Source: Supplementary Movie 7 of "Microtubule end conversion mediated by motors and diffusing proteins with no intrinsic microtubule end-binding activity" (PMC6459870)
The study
The authors use purified proteins, without cells, to study how microtubules interact with two kinetochore components: the plus-end-directed kinesin CENP-E (truncated, motor domains only) and the microtubule-binding Ndc80 complex, placed together on beads.

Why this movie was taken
It is a variant of a dynamic-microtubule assay, made in buffer with 7 mM MgCl2 instead of 2 mM; magnesium is a known effector of microtubule polymerization. Green: beads of about 1 µm, fixed to the coverslip and coated with GFP-tagged CENP-E motor and Ndc80. Red: HiLyte647-labelled, GMPCPP-stabilized microtubule seeds. In this assay the seeds first glide on the beads, then unlabelled soluble tubulin (about 6 µM) and GTP are added; any microtubule built from it is not visible. Single merged panel, epifluorescence, 32 °C. The methods give 60 frames per min for this assay; playback is 30 times faster than real. No clock is printed. Scale bar 3 µm.

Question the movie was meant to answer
How do the red microtubule segments behave relative to the green beads over time in high MgCl2, and in which directions and how fast do they move?

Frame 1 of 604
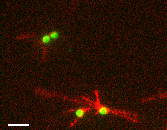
The parts of this system are two kinetochore proteins on a fixed bead and the microtubules they hold. CENP-E motor domains walk toward the microtubule plus end, and because the bead cannot move, the motor instead slides the microtubule past it, minus end leading, until the plus end reaches the bead. Ndc80 binds the microtubule wall without walking, and on the bead it probably helps keep that end from being lost. In cells, this pairing would help turn a side-on attachment into an end-on one. Once tubulin and GTP are present, plus ends held at a bead could grow, pushing the labelled seed outward across an invisible stretch of new polymer, or shorten, drawing it back. Magnesium promotes assembly and, in other work, also speeds disassembly, so 7 mM tests whether the attachment survives altered dynamics.

At the start, several seeds are already associated with the beads. The most crowded bead carries a bright seed about 2.5 µm long and fainter ones radiating in other directions, suggesting attachment near their ends. Beside the paired beads, one faint seed lies about 1 µm away, a gap that unlabelled polymer might bridge. A single frame shows neither polarity nor movement, so end-on attachment is still a guess.

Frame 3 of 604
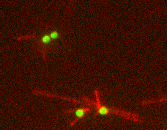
Over these 2 seconds the attachments hold, and no seed clearly moves toward or away from its bead. The bright seed keeps the same reach and angle on the crowded bead. Truncated human CENP-E walks at about 0.14 to 0.18 µm per second in other work (PMC8905165), so free sliding would shift the seed by only about 0.3 µm in this time, and Ndc80 on the same bead probably slows it further. This stillness therefore cannot yet separate an end held at the bead from a side-on attachment that is stalled or slow.

The fainter seeds shift slightly, mostly in angle, and their outer portions look blurred, which fits thermal pivoting about a held point. The faint seed beside the paired beads keeps its gap of about 1 µm. Tip growth is typically only around a micrometre per minute, so 2 seconds is too short to show whether invisible polymer is lengthening there.

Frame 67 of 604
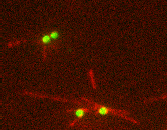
The bead is probably holding a growing plus end on the bright seed: invisible tubulin adds at the bead and pushes the labelled seed outward. Over 64 seconds the seed recedes fairly steadily by about 2.6 µm, keeping its length and still pointing back at the bead across a dark gap that is now more than 2.5 µm wide. A loose microtubule would be expected to drift and rotate freely, so unlabelled polymer likely bridges that gap, which weakens the stalled side-on reading I left open.

At about 2.5 µm per minute, the seed is faster than the growth rate I quoted but several times slower than free CENP-E walking (PMC8905165). Slow sliding along polymer that had already grown is not excluded.

The faint seed beside the paired beads and the long seed also shift outward, each by about 1 µm, while the long one swings. Several other seeds stay put, so the microtubules are not synchronized. None clearly returns, so there is no sign of shortening yet.

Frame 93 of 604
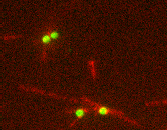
The bright seed's microtubule is probably still growing at its bead-held end. Over the next 26 seconds the seed moves about 1.4 µm farther out, at roughly 3 µm per minute, a little faster than before. Its length is unchanged, and its axis still extrapolates back to the crowded bead across a dark gap now more than 4 µm wide. Continuing tubulin addition explains a gap that keeps widening, while Ndc80 and CENP-E presumably keep a grip on the end that lets subunits in. Slow motor sliding along existing invisible polymer remains possible, because neither end of that polymer can be seen.

The faint seed beside the paired beads and the long seed also advance by around 0.6 µm each, or about 1.5 µm per minute, while swinging in angle as a tethered rod would under thermal motion. Blurred label gathers over and just above the paired beads from about 10 seconds into this stretch, probably a microtubule binding there or tilting into view. The other seeds close against the beads show no clear net movement. No microtubule visibly shortens, so high magnesium has not yet produced a detectable switch to disassembly here.

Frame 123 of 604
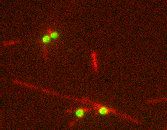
The bright seed's microtubule is most likely still adding tubulin at the plus end held by the crowded bead, so the labelled seed moves outward without changing length. It travels about 1.1 µm in 30 seconds, roughly 2.1 µm per minute, somewhat slower than in the previous stretch, opening the dark gap to about 5.5 µm. The seed wobbles and sometimes blurs, yet its axis still points back at the bead, as expected for a thermally bending microtubule tethered through invisible polymer.

The long seed also gains about 1 µm of reach while swinging, so a second microtubule is probably growing too, although its inner end is lost among the crowded seeds.

By contrast, the faint seed beside the paired beads mainly swings, with no net travel that clearly exceeds that motion. Seeds close to the beads also stay put. These microtubules may be pausing, held side-on, or attached by an end that is not growing. No sustained inward movement appears, so shortening remains undetected.

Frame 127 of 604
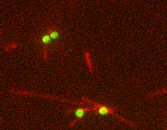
The microtubules are swinging about their bead attachments under thermal motion, and growth is too slow to stand out over 4 seconds. The bright seed sweeps sideways by about 0.6 µm and tilts by some 7 degrees, so its axis still points at the crowded bead. Its distance from the bead rises by only about 0.1 to 0.2 µm, consistent with its earlier outward rate but too small to measure reliably. Because seed and dark gap rotate together, stiff, unlabelled polymer probably connects them.

The long seed swings by more than 1 µm at its tip with no gain in reach. This separates it from a shorter neighbouring seed, and its label now seems to fade about 3 µm before the crowded bead. That supports invisible polymer there too, refining my earlier remark that its inner end was hidden.

The seed on the opposite side swings the other way around the bead, which argues against a uniform flow. None of the microtubules shows clear shortening or detachment.

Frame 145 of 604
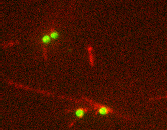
The bright seed's microtubule most likely keeps lengthening at its bead-held end. Over 18 seconds the seed moves about 0.7 µm farther from the crowded bead, roughly 2.3 µm per minute, with its length unchanged and a dark gap now about 6 µm. It swings back and forth on the way, but its axis still points near the bead. The broadly sustained growth over more than two minutes suggests that the attachment repeatedly admits tubulin without losing the end.

The long seed's outer tip gains perhaps 0.6 µm of reach while sweeping more than 1 µm sideways, so its microtubule is probably growing too, though the faint tip makes that rate uncertain.

On the opposite side of the bead, the seed swings to a steeper angle and back, then dims within a few seconds. Since GMPCPP seeds resist disassembly, it has probably pivoted out of focus rather than shortened. The faint seed left of the paired beads fluctuates without clear net travel, and the seeds close to beads hold their places. No microtubule yet shows sustained inward movement.

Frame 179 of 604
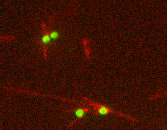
The bright seed's microtubule is probably still adding tubulin at its bead-held end at close to its earlier rate. The seed moves about 1.1 µm outward in 34 seconds, roughly 2 µm per minute, widening the dark gap to about 7.5 µm with no change in seed length. It swings and blurs more, as a longer, more flexible tether should allow.

A short microtubule above the paired beads emerges from the blurred label there and its tip creeps a few tenths of a micrometre outward while swinging, so a tubulin-adding end may be held there too. The faint seed left of the paired beads also recedes by about half a micrometre, roughly 1 µm per minute, as expected if its pause was temporary.

The seed on the opposite side of the crowded bead returns to focus within about 10 seconds and keeps its reach, supporting thermal pivoting over shortening. It is labelled right up to the bead, so there is no sign of new polymer there. The long seed also pivots, with its outer end now too near the field edge to measure growth reliably. No microtubule shows sustained inward movement.

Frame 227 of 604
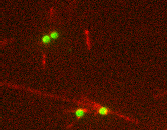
Two microtubules are probably adding tubulin at ends held by the paired beads. The seed below them was labelled right up to its bead and stays put for the first 10 to 15 seconds, then moves out about 1 µm, at roughly 1.5 µm per minute, with its length unchanged and a dark gap opening behind it. The seed above, which had begun to creep out earlier, now travels about 2 µm the opposite way, at roughly 2.5 µm per minute, blurring as it swings and also leaving a gap. Flow or drift could not carry both outward from the same beads. Both move several times more slowly than free CENP-E walking (PMC8905165), so growth fits better than unrestrained sliding. The lower seed's earlier stillness was therefore a delay, perhaps before the plus end could grow, rather than a permanent stall.

The bright seed gains about 1.4 µm, slowly over the first 25 seconds or so and faster after that, for an average of 1.7 µm per minute; its dark gap is now about 9 µm. Beyond the crowded bead, near the field edge, a faint seed whose axis points back at that bead has crept out by about 2 µm since the start, so a further slowly growing microtubule may be held there. The labelled microtubule on the far side of the crowded bead keeps its reach, and none clearly shortens.

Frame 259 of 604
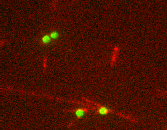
The bright seed's microtubule has probably switched from growth to rapid shortening while the crowded bead still holds its end. Until about 5 seconds before this frame, the seed kept moving outward, widening the dark gap from about 9 to 10 µm, at close to 3 µm per minute; the slow spell earlier was therefore not lasting. It then swings sideways and lies about 3.5 µm nearer the bead, unchanged in length and with its axis still pointing there. That retreat, at least 35 µm per minute, suits catastrophe of the GTP-tubulin extension, since magnesium speeds disassembly in other work (PMC9799970) and GMPCPP seeds resist it. Detachment and diffusion would also explain the jump, and a loose, blurred microtubule passing nearby makes the seed's identity a little less certain.

The two microtubules at the paired beads still move outward, the upper by at least 1 µm and the lower by about 0.5 µm, so any catastrophe is local to one microtubule.

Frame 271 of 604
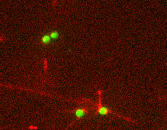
The microtubule's invisible extension shortens all the way back to the labelled seed while the crowded bead keeps hold of the end. The bright seed comes in at a nearly constant 0.8 µm per second, or 45 to 50 µm per minute, about twenty times faster than it grew out, and reaches the bead within about 8 seconds. This steady, directed approach makes my earlier alternative of detachment and diffusion unlikely. CENP-E sliding toward a plus end would drive the seed outward, so loss of GDP-tubulin at the bead is the better explanation.

Retreat stops once the seed touches the bead. Its length stays near 2.5 µm, as expected because GMPCPP-tubulin resists disassembly, and it then only pivots by some 20 degrees. Ndc80 probably helps hold the shrinking end, though the movie cannot separate its role from CENP-E's.

The lower microtubule at the paired beads stays extended, so this catastrophe was local.

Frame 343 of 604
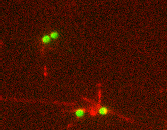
The crowded bead has probably kept its grip through the catastrophe, and tubulin is adding again at the held end. After its rapid return, the bright seed creeps outward over 72 seconds, its outer tip gaining about 0.8 µm at nearly constant pace with no clear change in seed length. That is roughly 0.7 µm per minute, about a third of its earlier growth rate, and any gap at the bead is still too short to show clearly. Regrowth from the stable GMPCPP seed fits best, though very slow CENP-E sliding remains possible.

A loose microtubule joins the one held below the paired beads. It settles in line with that seed within a few seconds, overlaps it for about 10 seconds, then slides about 2 µm inward in some 6 seconds and stays as a short labelled piece against the bead. It may diffuse along the microtubule already there until the bead's proteins bind it; what moves it is not visible. The lower seed itself moves out steadily by about 0.9 µm, so it has avoided catastrophe but lengthens more slowly than when it started. The upper one passes the field edge, leaving its fate unknown.

The long seed pivots, exposing a gap toward the crowded bead, which supports invisible polymer there. The opposite seed only wobbles. A labelled mass beside the crowded bead appears only now, probably loose material passing by.

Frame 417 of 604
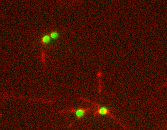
The crowded bead now probably holds two growing ends. The bright seed, back at the bead after its catastrophe, moves out about 1.6 µm in 74 seconds without shortening and opens a dark gap of a little over 2 µm. It speeds up to about 1.6 µm per minute for the first 40 seconds, nearly stalls for about 20, then resumes, so it is still slower on average than in its first run, but the gap strengthens the reading that the end stayed competent and regrew. The long seed's inner end recedes some 2.5 µm, roughly 2 µm per minute, and as it swings its axis keeps pointing back to this bead, as expected of growth through invisible polymer.

The far seed below the paired beads keeps creeping outward, then vanishes about 60 seconds in, between views 2 seconds apart. Shortening at the rate seen earlier would have needed about 5 seconds to bring it home, and nothing arrives at the bead, so detachment is more likely than catastrophe, though a swing out of focus is possible. The short microtubule nearer the bead, the one that had slid in alongside it, now creeps outward by about 0.6 µm and leaves a gap, so its end is probably held and growing too.

The opposite seed only pivots. The labelled mass is gone within about 6 seconds, supporting loose material.

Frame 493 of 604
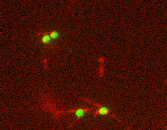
Tubulin is most likely adding steadily again at the crowded bead, so the end that went through catastrophe has recovered most of its growth. The bright seed moves outward about 2.1 µm in 76 seconds with its length unchanged, opening the dark gap to roughly 4.5 µm. At about 1.7 µm per minute it is faster than early in the regrowth but still slower than in its first run. This second long extension from the same bead suggests the attachment can support repeated growth, although slow sliding along unseen polymer remains possible.

A second retreat probably occurs at the paired beads. After about 40 seconds a seed re-enters from the field edge where the faint left seed had passed out of view. Its axis points straight at the beads, and it advances a micrometre or so every 2 seconds. It blurs before contact, and about 10 seconds later a labelled microtubule lies against the left side of these beads and stays. This fits catastrophe of that microtubule with its end still held, although capture of a passing microtubule is not excluded. The lower seed meanwhile advances about 0.9 µm, around 0.7 µm per minute, so neighbouring ends behave independently.

The long seed swings and stays visible for about 50 seconds, then fades in place without retreating, which suits tilting out of focus. Diffuse label crosses its path only at the end, probably passing material. The opposite seed fades and returns, supporting pivoting through focus.

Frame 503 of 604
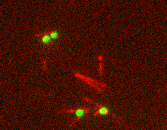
A loose microtubule probably diffuses through the gap between the crowded bead and the bright seed, while bead-held growth is too slow to show much in 10 seconds. The hazy label seen at the left passes the crowded bead within a few seconds, spreads into the gap by about 8 seconds, then sharpens into a rod more than 4 µm long as it enters focus. Its axis misses the crowded bead, and no bead lies at either end. One end is fanned out, as expected if a free rod tumbles during the exposure. It crosses about 8 µm in 10 seconds, plausible for diffusion with some flow but too fast for growth. It is not the long seed, which comes back into view as a faint line still pointing toward the crowded bead while the haze is beside it.

The bright seed gains about 0.3 µm, consistent with continued slow growth but close to its wobble. The lower seed at the paired beads and the bead-bound seeds hold their places, so no attachment visibly shortens.

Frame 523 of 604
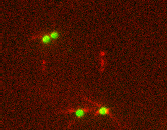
The bright seed's microtubule is probably still adding tubulin at the end held by the crowded bead. The seed moves out about 0.6 µm in 20 seconds with its length unchanged, widening the dark gap to more than 5 µm. At about 1.7 µm per minute this matches the recent regrowth rate, so the second extension continues without sign of another catastrophe, although sideways wobble makes the exact rate uncertain.

The loose microtubule supports the free-rod reading: it shifts about 3.5 µm within 2 seconds, turns slightly, and is gone by 4 seconds. Its passage away from the left in successive views could also reflect weak flow. It comes within a few micrometres of the crowded bead but is not captured.

The lower seed at the paired beads only wobbles, with no clear net travel. The microtubule left of the paired beads shows a little more reach than before, which could be early growth or a change of tilt. The labelled microtubules around the crowded bead vary in visible reach from moment to moment, as expected from pivoting through focus rather than growth or shortening.

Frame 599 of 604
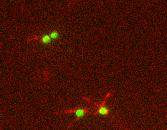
The crowded bead carries the same microtubule through a second catastrophe and most likely keeps hold of its end throughout. For about 25 seconds the bright seed edges outward until the dark gap is nearly 6 µm. It then swings sideways and comes straight in, reaching the bead in about 10 seconds. Every step of the approach is visible, at close to 0.7 µm per second, or roughly 40 to 45 µm per minute, much like the first retreat. The seed keeps its length and its brighter tip still faces outward, so depolymerization of the unlabelled extension down to the GMPCPP seed explains this better than detachment and chance recapture. For the last 38 seconds it sits at the bead, turned some 30 degrees from its approach to growth, without regrowth, perhaps pausing.

The lower microtubule at the paired beads meanwhile moves out about 1.4 µm, roughly 1.1 µm per minute, while blurring, and the one to their left gains about 0.6 µm. Continued growth of both argues against a field-wide trigger for catastrophe. The remaining bead-bound seeds mainly fluctuate in reach and focus.

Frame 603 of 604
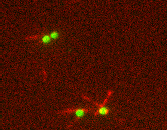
The crowded bead still holds its microtubule after the second catastrophe, and nothing clearly grows or shortens in these 4 seconds. The bright seed keeps its inner end at the bead and its brighter tip outward. That tip reaches perhaps 0.2 µm farther, but this is no larger than its wobble and would be fast for tubulin addition at the rates seen here, so regrowth is not established. A freely diffusing rod would probably have left the bead by now, which favours continued attachment, though it does not show whether the seed is held by its end or partly along its side.

The lower seed at the paired beads keeps its distance, so its invisible extension has probably not collapsed. The seed left of the paired beads and those around the neighbouring single bead change only in sharpness and visible reach, as expected from thermal pivoting through focus. Whether the crowded bead would support a third round of growth remains open.

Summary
CENP-E motors on a fixed bead drive microtubules until their plus ends arrive there. Ndc80, which binds the wall without walking, probably helps the bead keep that end while tubulin enters or leaves. The unlabelled polymer is inferred from the widening gap between bead and seed.

The crowded bead's microtubule showed this most clearly. Its seed touched the bead at 0 s, then moved outward until about 253 s, reaching a gap near 10 µm. It returned to the bead by about 267 s without shortening, as expected if the extension depolymerized to the stable GMPCPP seed. It then extended again, to nearly 6 µm by about 549 s, came straight back by about 561 s, and stayed there to the end (602 s).

Other microtubules grew independently. The seed left of the paired beads receded from the start until it left the field, and a seed probably identical to it came rapidly back at about 457–475 s. The one above those beads crept out from about 100–140 s and the one below from about 190 s. A loose microtubule joined the lower one at about 273 s, reached the bead by 295 s and later moved out too; the original lower seed vanished at about 402 s, probably by detaching.

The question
Mostly answered. Seeds move outward from fixed beads slowly and return rapidly, in different directions around the beads. The bright seed moved out at about 1.7–3 µm per minute in its first run, averaging 2.2 (frames 21–253). In its second it moved at 0.7 (frames 271–343), nearly stalled around frames 385–409, and reached 1.7 (frames 409–547). It came in at 45–50 µm per minute (frames 257–267) and 40–45 (frames 553–561). Other measured seeds moved out at about 0.4–2.5 µm per minute, and several did not travel. In the companion movie at 2 mM magnesium, two seeds moved out at about 0.4–1.1 µm per minute and returned within some 4–8 seconds. The bright seed's growth is therefore about two to four times faster here, with similarly abrupt returns. Polymer and polarity are unseen and only a few microtubules are compared, so this fits faster tubulin addition in high magnesium without proving it.

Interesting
1. Regrowth began at about a third of the first run's rate, then accelerated from 0.7 to 1.7 µm per minute. The held end may need to regain a growth-competent arrangement, or CENP-E and Ndc80 may hinder early addition. Moderately sure of the rates, unsure of the cause. Labelled tubulin and repeated cycles on beads with Ndc80 or CENP-E alone would test this.

2. Several seeds stayed at the crowded bead for ten minutes while a neighbour on it grew and shortened twice. They may be held side-on or by minus ends. Fairly sure they did not travel, unsure why. Polarity-marked seeds would test this.

3. The bright seed ended the movie tilted roughly 40 degrees from its starting direction, still at the bead. Both returns were steady and directed, so the attachment may act as a flexible swivel that holds the shortening end; brief loss and recapture at contact cannot be excluded. Faster imaging and optical trapping could distinguish these.

